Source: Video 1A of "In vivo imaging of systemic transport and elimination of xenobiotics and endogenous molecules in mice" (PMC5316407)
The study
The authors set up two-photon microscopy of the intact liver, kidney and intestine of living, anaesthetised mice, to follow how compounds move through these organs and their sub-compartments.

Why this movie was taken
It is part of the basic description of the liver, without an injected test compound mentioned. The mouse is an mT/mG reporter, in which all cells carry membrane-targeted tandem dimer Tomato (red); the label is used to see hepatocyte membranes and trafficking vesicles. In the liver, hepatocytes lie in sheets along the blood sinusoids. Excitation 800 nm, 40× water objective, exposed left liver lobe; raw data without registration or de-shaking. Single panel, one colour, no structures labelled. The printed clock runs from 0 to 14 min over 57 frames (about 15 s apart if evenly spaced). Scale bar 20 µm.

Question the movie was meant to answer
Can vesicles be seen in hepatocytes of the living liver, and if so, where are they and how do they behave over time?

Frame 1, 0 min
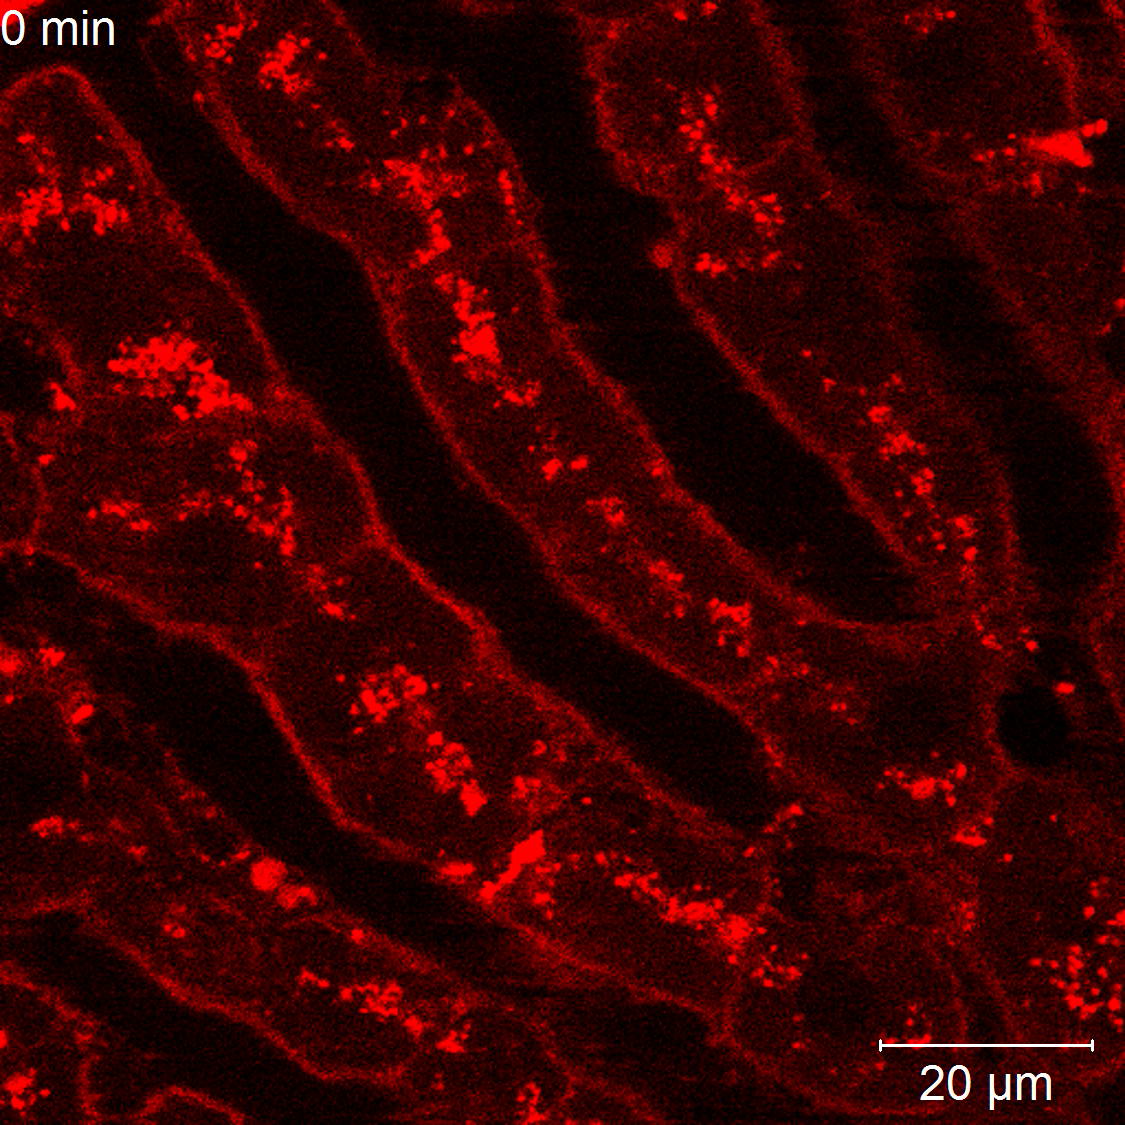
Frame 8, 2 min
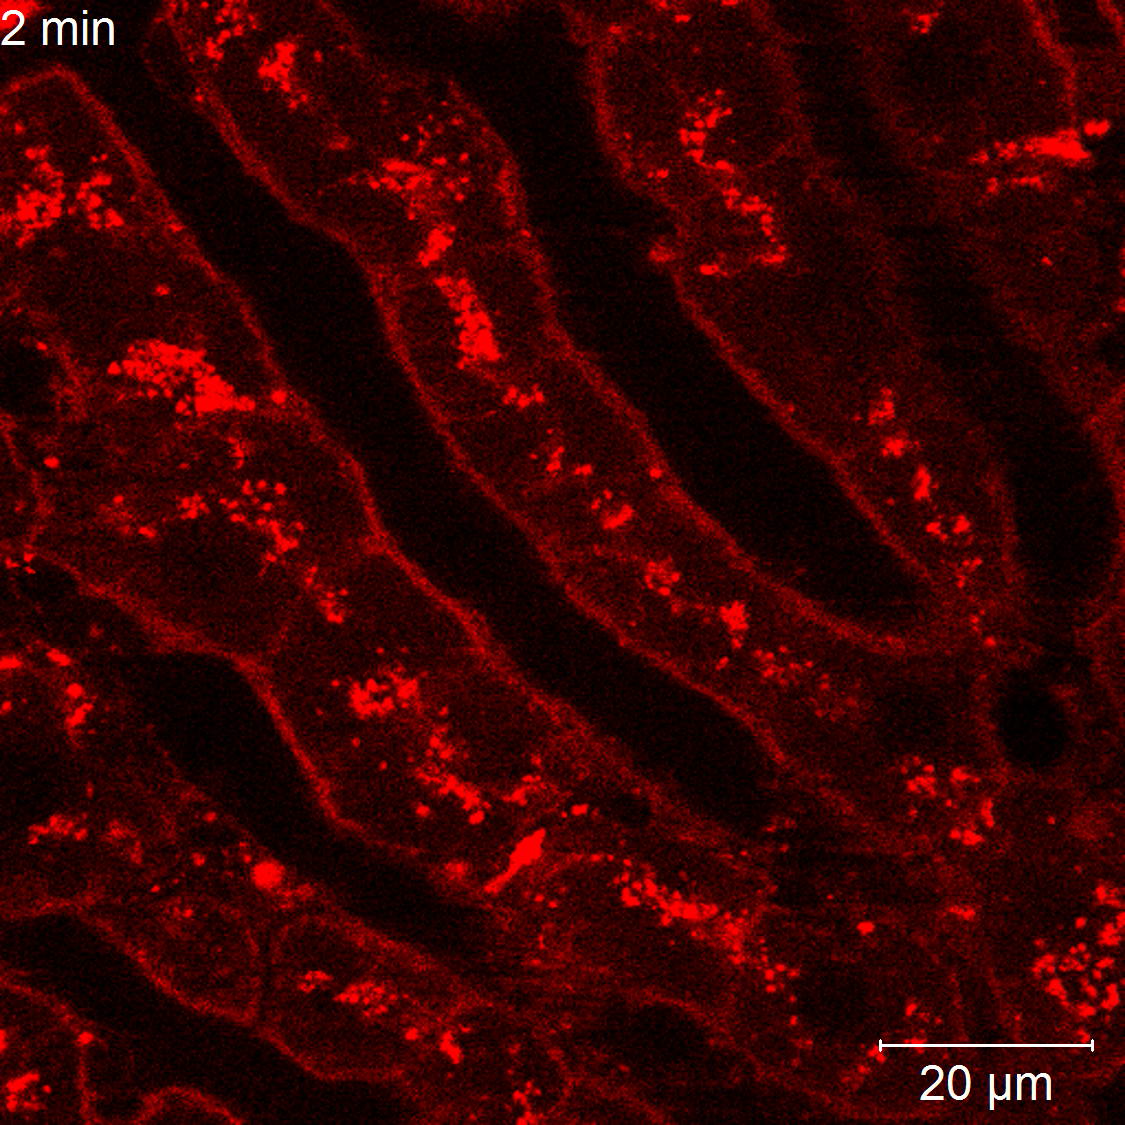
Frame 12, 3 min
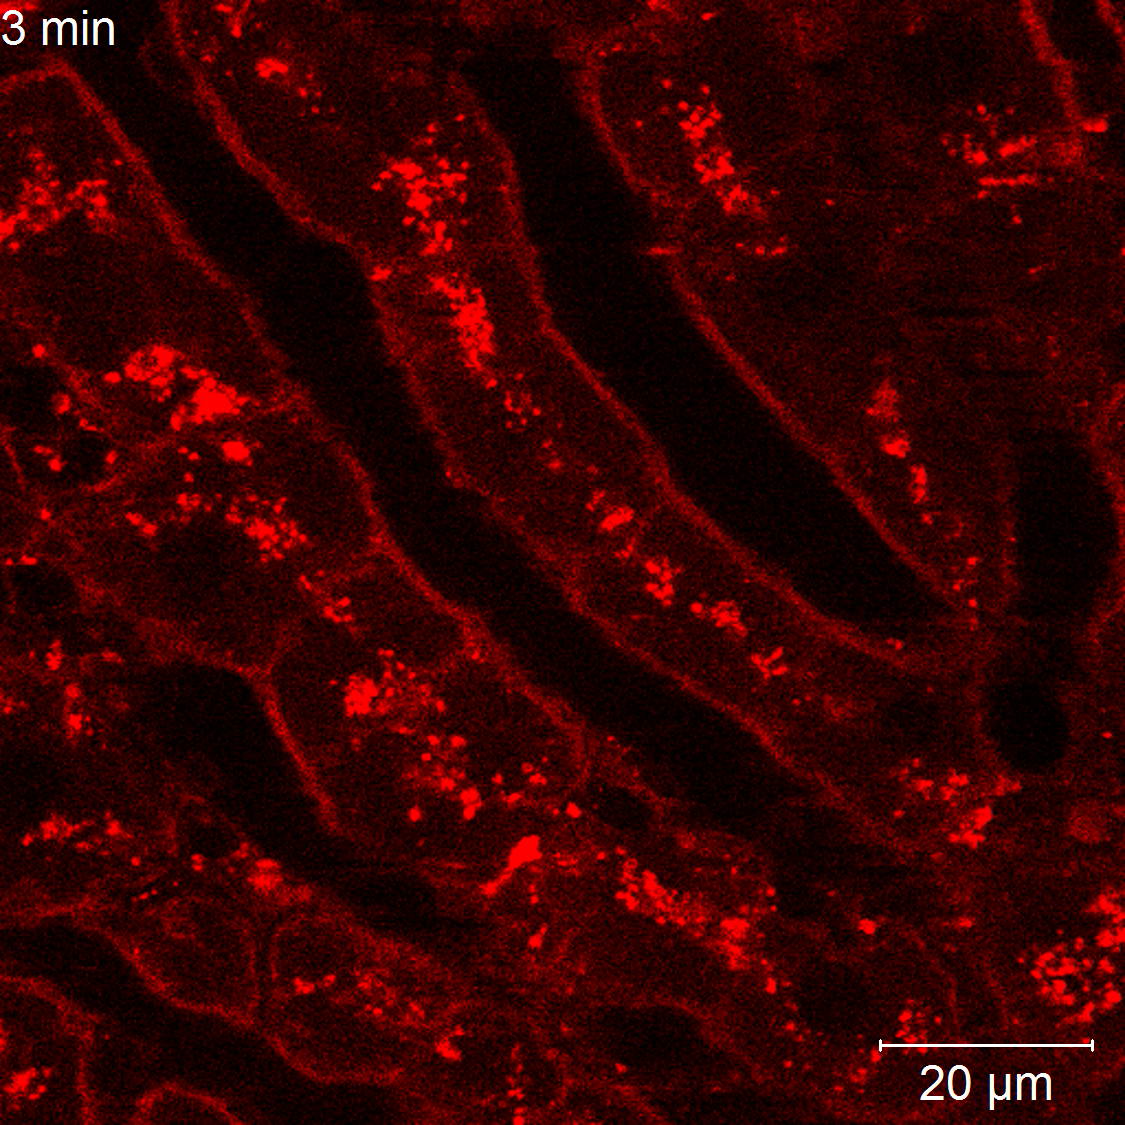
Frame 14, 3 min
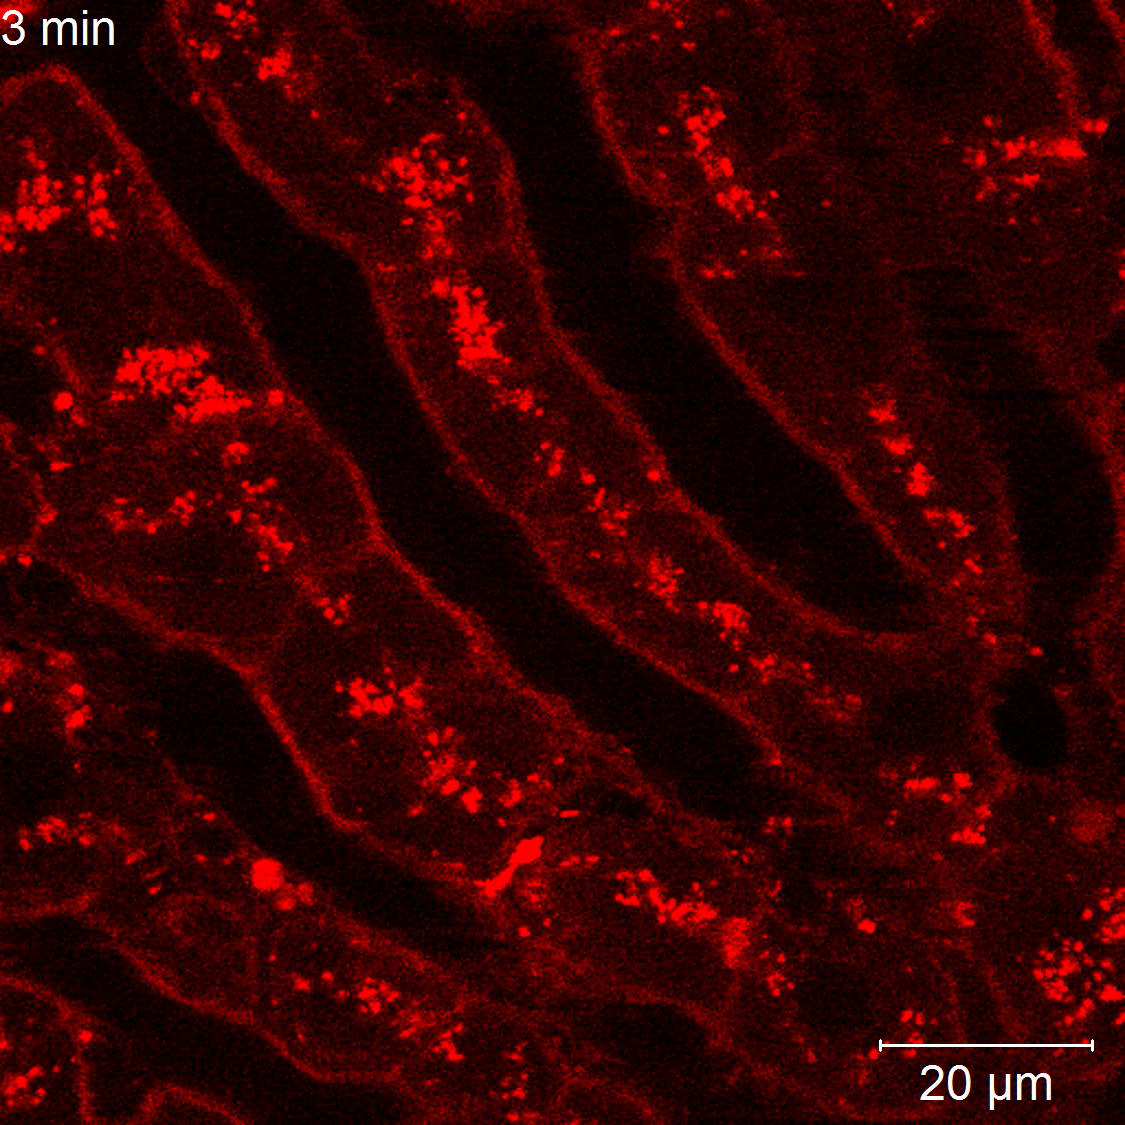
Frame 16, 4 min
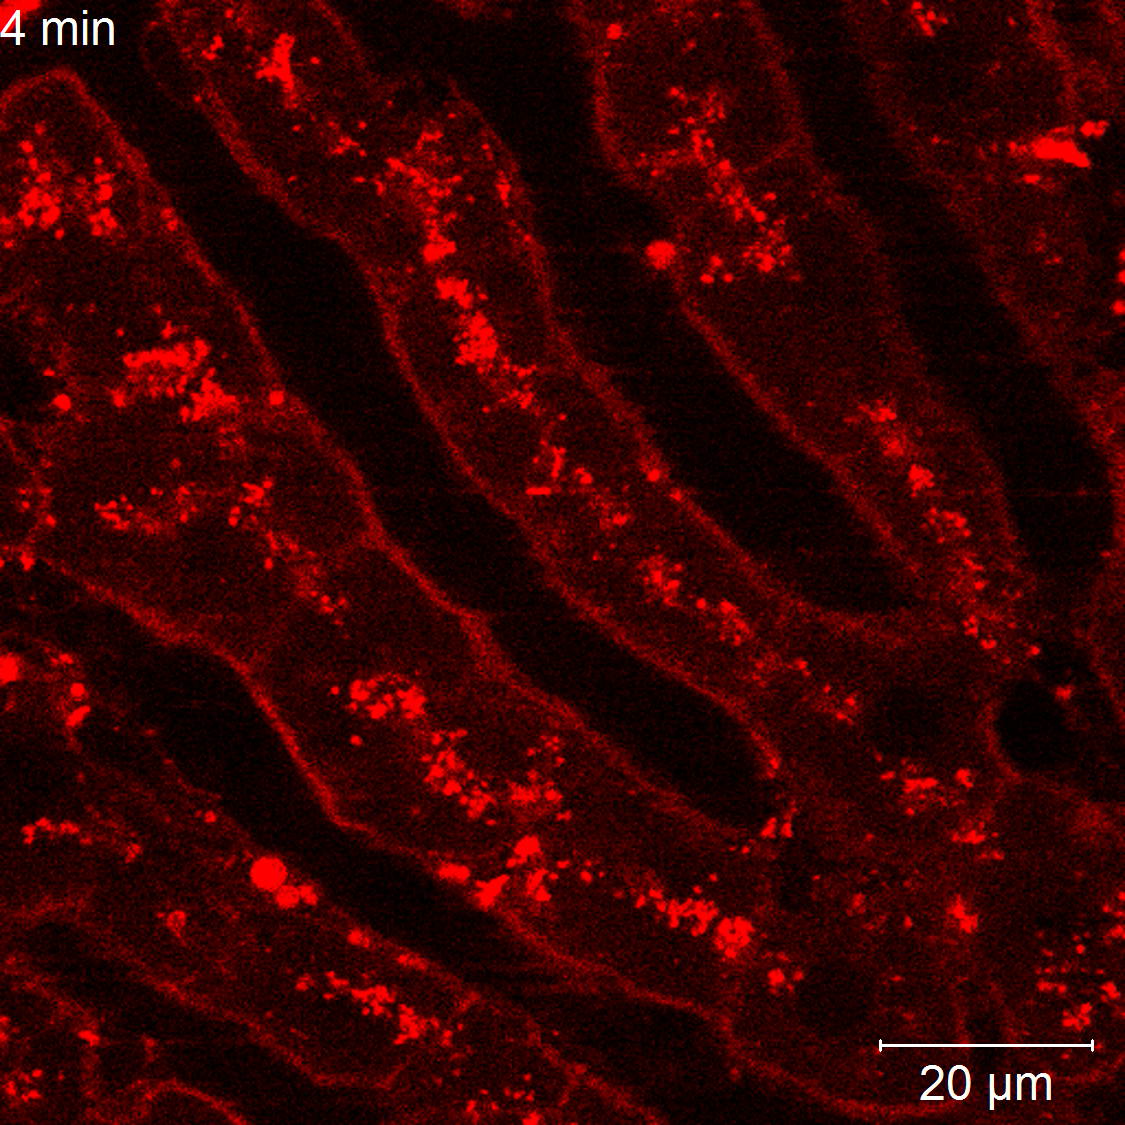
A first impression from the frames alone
Scattered puncta condense into compact bars and a junction-like pattern while the nearby sinusoidal borders stay in place. At the start the short arm is a loose row of separate puncta and the small cluster is a thin string. From about frame 29 the arm is a dense bar meeting the oblique chain, and the small cluster is a compact clump; both persist to the end. The sinusoidal borders on both sides of the plate look nearly the same early and late, so a section change alone is a less comfortable explanation here than elsewhere. Inference: organelles may be gathering along a branch point of the canalicular network, for example through increased minus-end transport, slower release, or a response to anaesthesia or light. A small focus shift along an oblique canaliculus remains possible.

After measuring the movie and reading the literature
Granules bunch together in one liver movie
In one 14-minute film of a living mouse liver, 13 of 14 hand-picked pools of bright granules broke into fewer, mostly larger clumps by about 8 to 10 minutes even where cell outlines matched, but this did not clearly repeat in three related films and there is no depth image to rule out a small focus shift.

What could not be tested comes first. There is no z-stack, canalicular marker or light-dose comparison, so neither depth nor cause can be settled; and none of the three sibling mT/mG liver movies clearly repeats the effect.

Hepatocytes hold vesicles and lysosomes beside the bile canaliculus, and the source says that vesicles cluster there. The first reader proposed that two such pools condense while the plate's edges hold still.

The condensation of the two pools is in the pixels. The arm's spread falls from 4.5 to 3.4 µm and the small cluster's from 3.0 to 1.9 µm. In the reader's own test, early and mid-movie frames with matching outlines, both spreads fall in 20 of 20 pairs. Pairs share frames, so I repeated the test with the pool as the unit. Of 14 hand-drawn pools, 13 have fewer pieces, 12 larger pieces and 12 a narrower short axis, with outlines matching as well as early frames match one another; only 9 shorten lengthwise. In a null comparison of frames 1-5 with 6-10, pieces fall in 8 of 14. A true section change at frames 11-14 disturbs outlines far more.

Much speaks against a broader claim. Borders hold only to about frames 30-38. Blind tiling shows no trend (14 of 29 tiles), though that measure misses some known pools. Neighbour spacing does not shrink across the field, isolated spots increase, and spot counts show no central enrichment. The arm's signal nearly doubles, so granules also enter the plane or brighten.

Spots also move less, 0.29 to 0.19 µm per frame. Two of three supposedly static objects steady as well, and my border-jitter control was insensitive, so arrested transport is possible, not shown.

Elsewhere, Video 1B and the LysM liver neither gather nor slow. The Tie2 liver looks alike along one canaliculus, but there the section changes and the count is trendless. In both colour movies puncta are over twice as green relative to red as membranes, so some may be autofluorescent lysosomes.

I put in-plane consolidation at 50% and focus drift at 35%; narrowing across the axis is what both would give. Delivery along microtubules towards canaliculi is established, but transport, release, anaesthesia and light are untested here. What remains new beyond the source is a change with time in one field. Short z-stacks with a canalicular marker, at two laser doses, would decide.

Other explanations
1) Slow focus drift along the canalicular axis, about 35%. For: narrowing across the short axis is what bringing an axis into the plane would give; borders move and dim late; the Tie2 movie shows such a picture with a section change; arm signal nearly doubles. Against: outline matching at the early-early ceiling in 14/14 pools; the known excursion disturbs outlines much more. Near-vertical walls are a weak depth gauge, so a sub-micrometre shift is not excluded.
2) Brightening or saturation merging spots, about 10%. For: saturated pixels 0.78 -> 1.17%. Against: fixed-area masks, flat top-spot contrast.
3) Tissue contraction, about 5%. For: plate narrows about 6% (estimated from profile peaks). Against: arm spread falls 25%, small cluster 37%.
4) Stress from light, ischaemia or anaesthesia: a possible trigger, not an alternative. Untested. Sibling movies under the same general protocol do not slow in 2/2 measured.

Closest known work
Nearest: PMC5316407 (passages opened), same movie, same clustering near canaliculi. Left as new: only the change with time, in one movie.
PMC4582071 (passages opened): review; cargo endosomes travel on microtubules and pass to the pericanalicular actin system. Same place and direction; differs: transporter cargo, no gradual gathering in vivo.
PMC3958433 (passages opened): ABCB11-YFP trafficking in sandwich-cultured hepatocytes needs LKB1 and microtubules. Differs: culture, known cargo, no pool condensation.
PMC5341010 (opened): commentary on the source, nothing on vesicle dynamics.
PMC11999924 (abstract only): liver autofluorescence from lipofuscin, vitamin A and lipid droplets; identity only.
The ten searches gave no report of minute-scale condensation in living liver; titles and abstracts of open papers only.

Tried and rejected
Blind 14 µm tiles: no compaction (14/29); the metric recovers only some known pools. Field-wide spacing and neighbour counts: no condensation. Distance from sinusoid: unusable, since the mask grew. Automatic border crossings: caught puncta, so profile peaks were read instead. Border jitter: phase correlation had no control; block matching had a 0.28-0.34 µm floor and barely saw added motion; both dropped. Thresholded colour ratio in LysM gave no difference (0.29 v 0.29) before local background was removed. First LysM gathering test ran out of memory, rerun in a check.

